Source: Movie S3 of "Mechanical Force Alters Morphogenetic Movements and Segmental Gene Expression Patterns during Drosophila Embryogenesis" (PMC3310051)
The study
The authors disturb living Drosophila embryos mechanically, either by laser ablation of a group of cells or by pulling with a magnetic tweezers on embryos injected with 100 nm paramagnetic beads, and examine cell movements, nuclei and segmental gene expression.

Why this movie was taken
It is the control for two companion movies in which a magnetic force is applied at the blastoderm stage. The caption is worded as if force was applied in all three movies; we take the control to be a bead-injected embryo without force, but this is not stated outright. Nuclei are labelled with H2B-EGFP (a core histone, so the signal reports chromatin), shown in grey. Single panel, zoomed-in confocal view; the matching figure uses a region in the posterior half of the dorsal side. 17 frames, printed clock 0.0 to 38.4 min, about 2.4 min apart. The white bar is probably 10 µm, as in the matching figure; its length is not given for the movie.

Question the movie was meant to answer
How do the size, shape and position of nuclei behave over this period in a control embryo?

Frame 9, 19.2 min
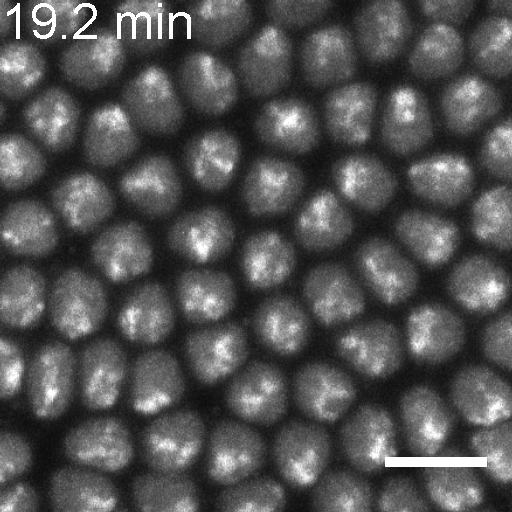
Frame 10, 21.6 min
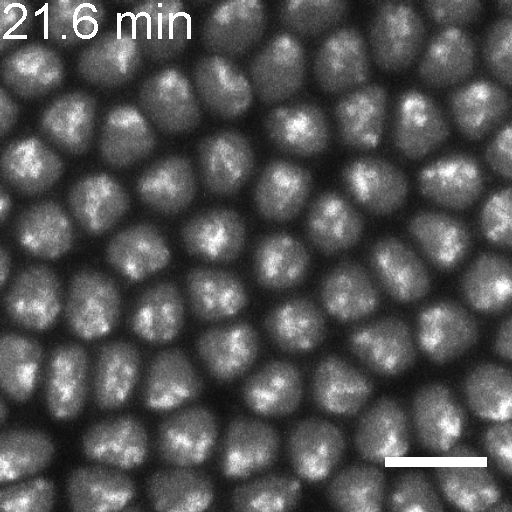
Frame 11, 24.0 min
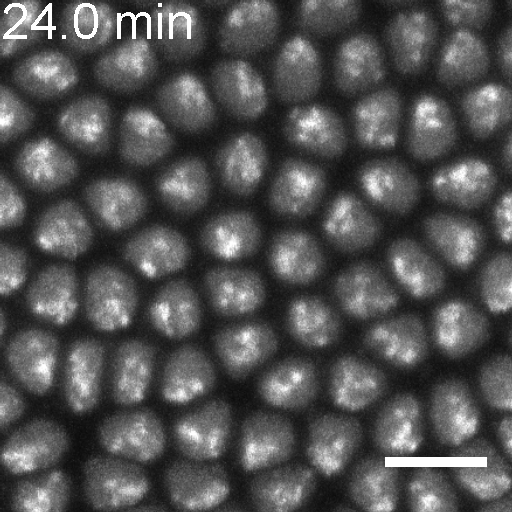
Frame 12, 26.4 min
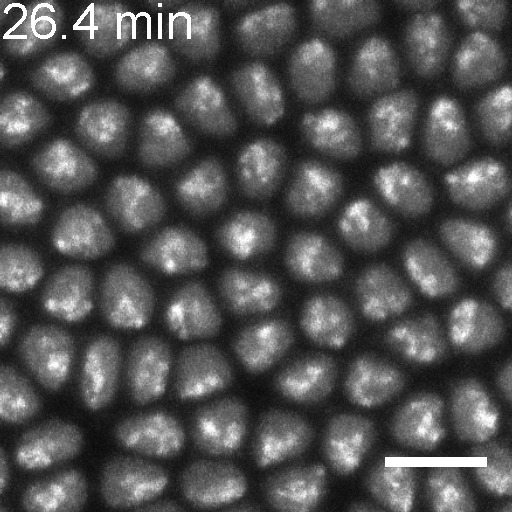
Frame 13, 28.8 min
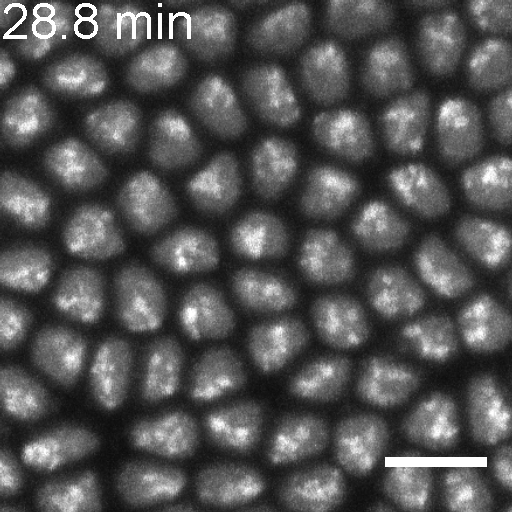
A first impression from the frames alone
A second vacancy travels with the sheet, stays open, and neighbouring nuclei point into it. Frames: a nucleus-sized dark space is visible beside the narrowed pair by 19.2 min. It keeps its place among the same nuclei to 38.4 min while they travel more than 10 µm (if the bar is 10 µm). It stays open although the sheet compacts around it. Bordering nuclei are among the most deformed in the field: the pair's rear member has its outer tip toward the space, and the nucleus on the space's trailing side becomes a long spindle aimed at it (clearest at 28.8-33.6 min). Established knowledge: nuclei expelled from the blastoderm cortex can leave their centrosomes at the surface. Inference: an orphan centrosome with a live aster could hold this territory open and pull on the neighbouring envelopes. That would explain both the persistence and the inward-pointing shapes. Passive stretching into free space, or a nucleus lying below the plane, could look the same.

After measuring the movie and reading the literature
Most nuclei around one gap point inward
In a control fly embryo, five of six tracked nuclei around one nucleus-sized gap point into it while it moves with the cell sheet, but an ordinary gap in the same movie does so too for a time, so crowding and cell shape explain it better than a hidden centrosome, which could not be tested here.

First, what cannot be tested: the proposed cause, a live centrosome in the gap pulling on neighbours, needs centrosome, membrane and depth data. The movie has only a chromatin label, so the mechanism remains untested.

What is seen. A nucleus-sized dark space enters at the lower left by 14-17 min and moves with the sheet to 38.4 min, 10-12 um after frame 9 if the bar is 10 um. It is the widest gap in frames 14-17. Five of six tracked nuclei around it lie within 30 degrees of its centre throughout frames 14-17, although one is nearly round; the sixth, as long as any, mostly follows its row. Alignment is 0.65-0.81 against about zero around other gaps in those frames, with shuffled orientations giving p of 0.002-0.039. Nuclei near the gap are longer than the field, 1.6-2.05 against 1.3-1.46. This is one gap, chosen after viewing, with correlated frames.

One part fails: the sheet hardly compacts while the gap is followed. Typical spacing is flat from frame 9.

Is the pointing special? Only partly. Of three other gaps tracked in the same movie, one (C) has inward-pointing neighbours (0.57-0.71 in frames 9-13), one (B) has none, and the gap left by a nucleus visibly lost early has no lasting pointing. In the two force movies 2 of 18 large gaps pass p<0.05, about what chance gives. Persistence is not special either, though gaps B and C shrink.

Best reading, as inference. Cells crowd and elongate during tissue movement, and nuclei follow cell shape, as shown in the germ band (PMC11450824). The front pair member, away from the gap, is nearly parallel to the rear one, so crowding suffices for the pair. Timing does not decide: the pair is longest before the gap is widest, but the gap was already open. What made the gap is unknown: loose packing, a lost nucleus (gaps after expulsion are known, PMC13197460) or a deep nucleus. Its dark interior argues against a nucleus just below. Isolated asters push in extract (PMC10911390), which could keep space open but does not predict pulling. I give the pulling centrosome about 5%.

Source paper. Fig 1B,E and S2 report the general rise of varied nuclear shapes; Fig 3A shows this control only to 9.6 min. S6 and S8 do not bear on it. I found no mention of the gap. What is left as new is the inward orientation around one gap in one embryo.

Deciding test: z-stacks with membrane, centrosome and histone labels, scoring many gaps with and without a proven nuclear loss.

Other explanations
A. Active pull by an orphan centrosome (about 5%). The tests it needs, a centrosome or microtubule label and ablation, cannot be run on H2B alone. For: pointing and a persistent dark space. Against: gap C points without any seen loss, and the known-loss gap (A) has no lasting pointing, though the fate of its centrosomes is unknown; isolated asters in Drosophila extract show an effective short-range push (PMC10911390), which could keep space open but not pull; microtubules leave centrosomes as extension proceeds (PMC12697561). 
B. Chance and selection (about 10%): one gap picked after viewing, four to seven nuclei, correlated frames, p mostly 0.01-0.05 uncorrected. Against: stays positive over nine frames. 
C. Nucleus below the plane (origin, about 20%). For: nuclei disperse in depth in the germ band (PMC11450824). Against: interior darker than other gaps; a deep one would not show. 
D. Lost nucleus without an active aster (origin, about 25%). For: one nucleus is seen shrinking and vanishing elsewhere in frames 1-3, leaving a gap of similar lattice size. Against: that gap shrinks by frame 7, this one does not; its start is off the left edge. The empty-circle test cannot separate loss from a packing defect.

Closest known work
Nearest: PMC11450824 (opened by passages). Nuclei occupy 84% of the cell section, conform to cell shape, elongate and disperse in depth during extension, dependent on actomyosin. Same: nuclei shaped by cell shape and crowding. Differs: germ band, no persistent gap. 
PMC13197460 (opened by passages): gaps between cortical nuclei coincide with expelled nuclei, more so at elevated temperature; gaps between actin caps after expulsion also occur at 25 C. Same: nucleus-sized gaps. Differs: no neighbour orientation found in passages read. 
PMC12697561 (opened by passages): microtubules orient and disperse nuclei. No anucleate gap found in passages read. 
PMC10911390 (opened by passages): isolated asters push at short range ex vivo. No nuclei. 
PMC1794437 (opened by passages): dorsal nuclear density rises through flow and basal movement. 
What is left as new: only the measured inward orientation around one gap, in one embryo.

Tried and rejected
(1) Persistence as a sign of active maintenance: rejected, gaps B and C persist too. (2) Empty-circle size as a test for a missing nucleus: not decisive, known loss 1.24-1.31, this gap 1.09-1.37. (3) 'The pair elongated before the gap opened': withdrawn; the gap was open by frames 7-8 and the frame 9 value is spoiled. (4) 'Sheet compacts around it': spacing is flat in frames 9-17. (5) First alignment tests missed the rear pair member or split nuclei; repeated in checks. (6) Uniform whole-field direction: weak (0.07-0.30 in frames 13-17); local row order is stronger (0.67-0.88, n=4-7) and may contribute. (7) Pointing as unique to this gap: rejected, gap C.

